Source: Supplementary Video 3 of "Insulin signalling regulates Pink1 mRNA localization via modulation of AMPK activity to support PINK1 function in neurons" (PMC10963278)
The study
The authors ask whether cell metabolism, through insulin and the energy-sensing kinase AMPK, influences where the mRNA for the mitochondrial protein PINK1 sits in cultured mouse neurons, and what this means for mitochondrial quality control.

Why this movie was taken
It is the mitochondria-only channel of a two-channel time-lapse of a living primary mouse hippocampal neuron treated with 20 µM Compound C (CC), an AMPK inhibitor. Mitochondria carry mitochondrially targeted mRaspberry (magenta). Pink1 mRNA, tagged by the MS2/PP7-split-Venus method (green), is shown in companion videos and is not visible here. Single panel; live imaging was by spinning-disk microscope with a 60x lens, in Hibernate E medium. Imaging started 20 min after CC was added, one image every 30 s; the printed clock runs from 20:00 to 27:00 (min:s). Scale bar 10 µm. The white arrowhead is the authors' mark; this video's caption does not explain it, but in the merged companion video an arrowhead marks an mRNA dot. The caption does not say which part of the neuron is filmed.

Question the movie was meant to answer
Where are the mitochondria, and what do they do, during this period after CC addition, for comparison with the Pink1 mRNA channel?

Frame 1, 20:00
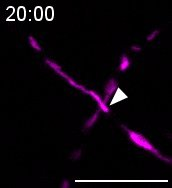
Two thin neuronal processes appear to cross here, outlined only by the mitochondria inside them, because mRaspberry labels the organelles and not the cytoplasm or plasma membrane. Neurites normally keep mitochondria spaced along microtubules, many parked and some hauled by kinesin or dynein, to supply ATP and buffer calcium far from the soma. Damaged ones are flagged by PINK1, a kinase that is degraded so quickly that distant mitochondria probably need it made nearby. Earlier work in neurons showed that Pink1 mRNA can ride on mitochondria through the outer-membrane protein SYNJ2BP and its partner SYNJ2a [PMC12858718]. The experiment asks whether inhibiting AMPK changes that association; this channel supplies only the mitochondrial map.

After 20 minutes in Compound C, one process holds a mitochondrial chain about 9 µm long ending near the crossing, then a gap and a thick, bright cluster or swollen mitochondrion tapering into a thin tail. A brightness step about 3 µm from the chain's end suggests that it may be two mitochondria end to end. The other process carries shorter, dimmer pieces, some probably out of focus. The network is therefore not wholly fragmented, but without a pre-drug frame neither the long form nor the thick one can be credited to the drug. The arrowhead lies beside the chain's tip; in the companion merged video of this same field it marks a Pink1 mRNA dot, which now sits on that tip. One frame cannot show motility.

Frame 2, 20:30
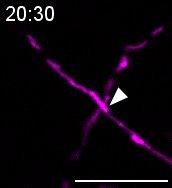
The mitochondria in this process are redistributing while the long chain stays parked. A thin mRaspberry-filled thread now spans the gap of over 2 µm between the crossing and the thick body, which has shortened from about 3 to 2 µm and slimmed. Most likely a mitochondrion in that body was drawn out along microtubules by a motor, or one of several bundled there slid free. That favours a cluster over one swollen organelle, though a slight focus change could exaggerate the thinning. Covering 2 µm in 30 s needs only about 0.07 µm/s on average, well within motor range.

The thread reaches the chain's tip, but brightness still drops sharply there. They may merely touch; fusion would need evidence of shared matrix or joint movement.

In the crossing process, a short piece now looks about twice as long and its outer neighbour has shifted roughly 0.6 µm away from the crossing. On the other side of the crossing, a dim mitochondrion has reached out about 1.6 µm farther, nearly to the next one. Mitochondria therefore still move and reshape in Compound C, while the arrowhead's site keeps its stationary mitochondrion.

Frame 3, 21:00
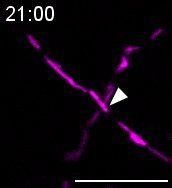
The chain beside the arrowhead is now resolving into two mitochondria. A break of roughly 0.3 µm separates a 2.8 µm piece at the crossing from the longer piece behind it. This could be fission, in which Drp1 constricts and cuts the organelle, but a step in mRaspberry brightness already lay at this spot at 20:00 and 20:30, so two mitochondria that had been touching end to end may simply have parted. AMPK promotes fission through MFF during energy stress [PMC11451547], but a division here would not by itself indicate AMPK activity or its loss. The piece at the crossing has not moved.

The bridging thread has withdrawn, reopening a gap of about 1.6 µm, while its remnant is brighter and joined to the thick body. That reversal favours a brief motor-driven excursion or transient contact over stable fusion. In the crossing process, the curved mitochondrion has shortened and thickened. The dim stretch beyond the crossing now reaches the next mitochondrion but has a narrow break in it, so it may be two mitochondria nearly touching, though focus may contribute.

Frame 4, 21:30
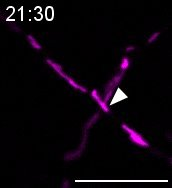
The two mitochondria beside the arrowhead are now clearly separate: their gap has roughly doubled to about 0.6 µm, so the break at 21:00 was real. Mostly the shorter one's facing end pulled back and rounded into a small knob, while its other end stayed at the crossing as if anchored. Rounding could follow fission or the release of an end-to-end contact, so the cause remains open.

The thick body keeps drawing in its thread, widening that gap to about 2 µm, and its opposite tail has nearly disappeared. Both may be condensing into it, though the tail could have moved away or lost focus.

In the crossing process, a dim mitochondrion now reaches the compacted bright one, suggesting sliding or contact without proving fusion. The outermost piece has slipped back about 0.4 µm, consistent with back-and-forth movement rather than sustained transport. The dim stretch beyond the crossing looks continuous again over some 6 µm. Two mitochondria may have met end to end there, or one long one may have come fully into focus.

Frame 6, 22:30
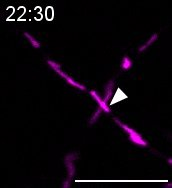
The mitochondria in the crossing process are rearranging most, while those in the marked process mainly hold position. By 22:00 the dim mitochondrion has left the compact bright one and drawn back toward the crossing, so their contact at 21:30 was temporary, not stable fusion. The stretch beyond the crossing has also come apart: one piece stays across the crossing while another moves away, leaving a gap of about 4 µm. This looks like motors sliding separate mitochondria apart, although fission or defocus could contribute. The short mitochondrion beside the compact one at 22:00 is gone from there by 22:30, and the outermost one has about doubled to 2 µm on its near side. The short one probably moved out and joined it, end to end or by fusion.

In the marked process, the thick body's thread held still until 22:00, then advanced about 1 µm toward the crossing, again without reaching the short mitochondrion there. Repeated extension suggests intermittent pulling on a tethered organelle. That short mitochondrion has lost its knob but remains separate, parked at the arrowhead, so this site keeps a stable mitochondrion in Compound C. In the companion merged video the Pink1 mRNA dot still overlaps its tip.

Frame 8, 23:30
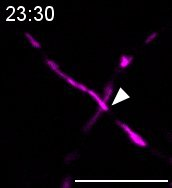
The mitochondrion at the crossing exchanges partners: it touches one neighbour, then rejoins the other. By 23:00 the thick body's thread bridged to its outer end. By 23:30 the thread had withdrawn, leaving a gap of about 1.4 µm, while the mitochondrion had slid about 0.3 µm the other way and closed its gap with the long one. They again form a chain of roughly 8.5 µm. A faint narrowing persists at the join, so this could be fusion or end-to-end contact without matrix mixing.

In the crossing process, a fragment of about 0.7 µm came off the outermost mitochondrion at 23:00, then disappeared as the compact bright mitochondrion gained a protrusion on that side. This is most simply the same short mitochondrion that left the compact one's side after 22:00, now shuttling back to dock there, although true fission is not excluded.

Separation and rejoining therefore continue in Compound C, although drug dependence cannot be judged. In the companion merged video the Pink1 mRNA dot moved by no more than about 0.1 µm along the process, so as the mitochondrion slid back the dot became only partly overlapped by its tip. The mitochondrion, not the mRNA, made that move.

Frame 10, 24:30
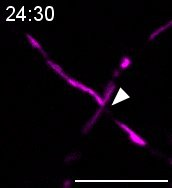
The short mitochondrion is leaving the marked site and merging into one outline with the longer one. Its free end drew back about 0.6 µm, while the far end of the pair barely moved. The chain kinked at 24:00, as if one mitochondrion pushed against the other, and by 24:30 it had straightened, with the narrowing at the join gone. Fusion, probably through mitofusins and OPA1, would explain this. However, the stretch next to the join brightened as the chain shortened, which is also what two ends sliding over each other would do. Its far neighbour now reaches it through a thin thread, perhaps another contact forming.

The thick body's thread shortened, then re-extended, leaving a gap of about 2 µm. In the crossing process, the compact mitochondrion lost its protrusion and rounded up, while a dim fragment appeared on its inner side. The outermost piece now spans at least 3 µm, through joining or replacement by an incoming mitochondrion.

In the companion merged video the Pink1 mRNA dot did not follow the retreating tip. It still touched the tip at 24:00 and by 24:30 lay just beyond it, its centre about 0.6 µm away. The mRNA therefore comes off this mitochondrion because the organelle withdraws while the dot stays, perhaps held by another structure. A dim mitochondrion of the crossing process still passes close to the dot.

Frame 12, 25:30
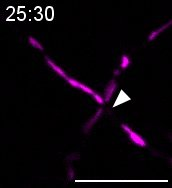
The marked site is losing mitochondria from both sides. The thick body's thread withdrew by about 0.7 µm, shortening and thickening, and the long mitochondrion's tip drew back a further 0.3 µm or so. The gap between them has widened from about 2 to 3 µm. In the companion merged video the Pink1 mRNA dot sits alone in that gap, its centre about 1 µm from the tip, having shifted slightly the opposite way. The mRNA is thus clear of both mitochondria that flank it in this process.

The long mitochondrion still holds together with no narrowing at the former join. At 25:30 its far half looks brighter than before, but the same half brightened for a single frame at 21:00, before any rejoining, so a focus shift is likelier than matrix mixing. Its far neighbour slid about 0.4 µm closer by 25:00, then fell back, and their connecting thread was gone by 25:30, so that contact was brief.

In the crossing process, the dim mitochondrion spanning the intersection first bent, then came apart, leaving a gap of nearly 1 µm and opening more space around the dot. This could be fission or the parting of two abutting organelles. Remodelling therefore continues in Compound C, mostly as small, local movements rather than long-range transport.

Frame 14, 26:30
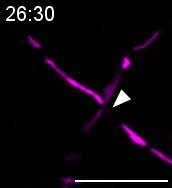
Mitochondria are arriving on both processes while the marked site stays empty of them. In the crossing process, the outermost mitochondrion slid about 2 µm toward the intersection, mostly after 26:00, at roughly 0.05 µm/s. Its trailing end followed into view, revealing a whole organelle about 3.4 µm long, so this is translocation rather than stretching, probably motor-driven. Its front now lies about 1 µm short of the compact mitochondrion. On that one's other side, the small fragment is gone and the dim mitochondrion has extended a thin tip to its place; they may have joined.

In the marked process, a mitochondrion appeared behind the thick body at 26:00, then brightened and lengthened outward with its near end fixed. It could have arrived from farther along or risen into focus. In the companion merged video a smaller Pink1 mRNA dot had been lying there without a mitochondrion, and the new one now runs beside it.

The long mitochondrion remains one smooth outline, but its far half has dimmed again and is only about half as bright as the rest. Shared matrix has therefore not evened out the mRaspberry signal, unless thickness explains the difference, and overlap remains possible. Its far gap has widened to about 1.5 µm. The gap of about 3 µm around the arrowhead is unchanged, so the retreat has paused, with the mRNA dot still isolated in it.

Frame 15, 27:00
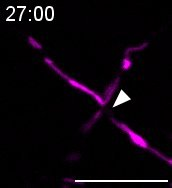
Mitochondria are closing in on neighbours in both processes. The outermost mitochondrion of the crossing process has reached the compact one: its trailing end advanced nearly 2 µm, about 0.06 µm/s, while its front now bends into the contact. It probably slid along a curved track or buckled on meeting a parked organelle; the compact mitochondrion barely moved and kept its brightness, so contact is clear but fusion is not.

In the marked process, the thick body sent its thread about 1.2 µm back toward the arrowhead, narrowing the gap from nearly 3 to about 1.6 µm. Behind it, the neighbour's near part thinned into a thread joining the body, consistent with stretching, contact or fusion.

In the companion merged video the Pink1 mRNA dot is still where the long mitochondrion's tip used to be, now about 0.8 µm from that tip and about as far from the returning thread. Mitochondria thus keep moving and remodelling over these seven minutes in Compound C, while this dot neither follows the one it sat on nor has yet been reached by another in its own process. A drug effect still requires untreated controls.

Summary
Neurons distribute mitochondria along microtubules, where motors, anchors, fission and fusion set their position and length. Here mRaspberry reports mitochondria in what appear to be two crossing neurites, from 20 to 27 min in Compound C. In the marked process, a chain of about 9 µm ended beside the arrowhead at 20:00. It came apart near the crossing by 21:00 and rejoined by 23:30. The join had smoothed by 24:30, by fusion or by overlap of the two ends, and the free end drew back about 1 µm in all between 23:00 and 25:30. The companion merged video of the same field shows that the Pink1 mRNA dot on that end stayed behind. The thick mitochondrial body facing it repeatedly sent out and withdrew a thin thread: it bridged the gap at 20:30 and 23:00, had withdrawn by 25:30 and was out again at 27:00. In the crossing process, neighbours met and parted, and the outermost mitochondrion travelled inward after 25:30 to touch the compact one at 27:00. The network was neither static nor wholly fragmented, and most movements were local and reversible.

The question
The movie answers where the mitochondria are: in the marked process, a long one lies on one side of the arrowhead and a thick body on the other, with shorter pieces in the crossing process. It also shows what they do: separate and rejoin (20:00, 21:00, 23:30), vacate the marked site (23:30 to 25:30) and move inward (27:00). Read with the mRNA channel, the dot overlapped the mitochondrial tip until 23:00, was partly off it at 23:30, lay just beyond it by 24:30 and ended about 0.8 µm from either neighbour in its process. The dot itself shifted only about 0.3 µm along the process, so the separation came mainly from the mitochondrion withdrawing while the mRNA no longer went with it. This fits other reports that AMPK phosphorylates SYNJ2BP to hold SYNJ2a and Pink1 mRNA on mitochondria, and that AMPK inhibition releases it [PMC12858718]. It is one dot, however, and several others stayed on the long mitochondrion. The companion videos are channels of this same recording, not controls, and Compound C is not very selective for AMPK [PMC12156883], so this recording alone cannot attribute any behaviour to AMPK inhibition.

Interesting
First, the mRNA dot held its place when its mitochondrion left. It may have been captured by another structure, such as an endolysosome, where Pink1 mRNA is reported to go after AMPK inhibition [PMC12858718]. Smaller dots behind the thick body likewise remained when a mitochondrial tail disappeared at 21:30, although that tail may have lost focus. I am confident of the separation and unsure of the anchor. A lysosome marker in a third channel, with phosphomimetic SYNJ2BP and untreated neurons, would test both.

Second, the marked pair separated and rejoined at the same place. This may be fission followed by fusion, or two organelles touching and then overlapping. The merged outline kept a far half only about half as bright as the rest, so I am undecided about fusion. Photoactivating matrix GFP in one partner would test for content mixing, and an outer-membrane marker would show whether the break was complete.

Third, the thick body extended its thread at least three times while its core stayed put, and the compact mitochondrion also kept its place while neighbours came and went. A motor may be pulling on anchored mitochondria, or members of a cluster may be sliding; the docking sites could be synapses. The repetition is clear, the mechanism a guess. Super-resolution imaging with labelled microtubules and synaptic markers, and syntaphilin or kinesin-1 knockdown, would separate these.

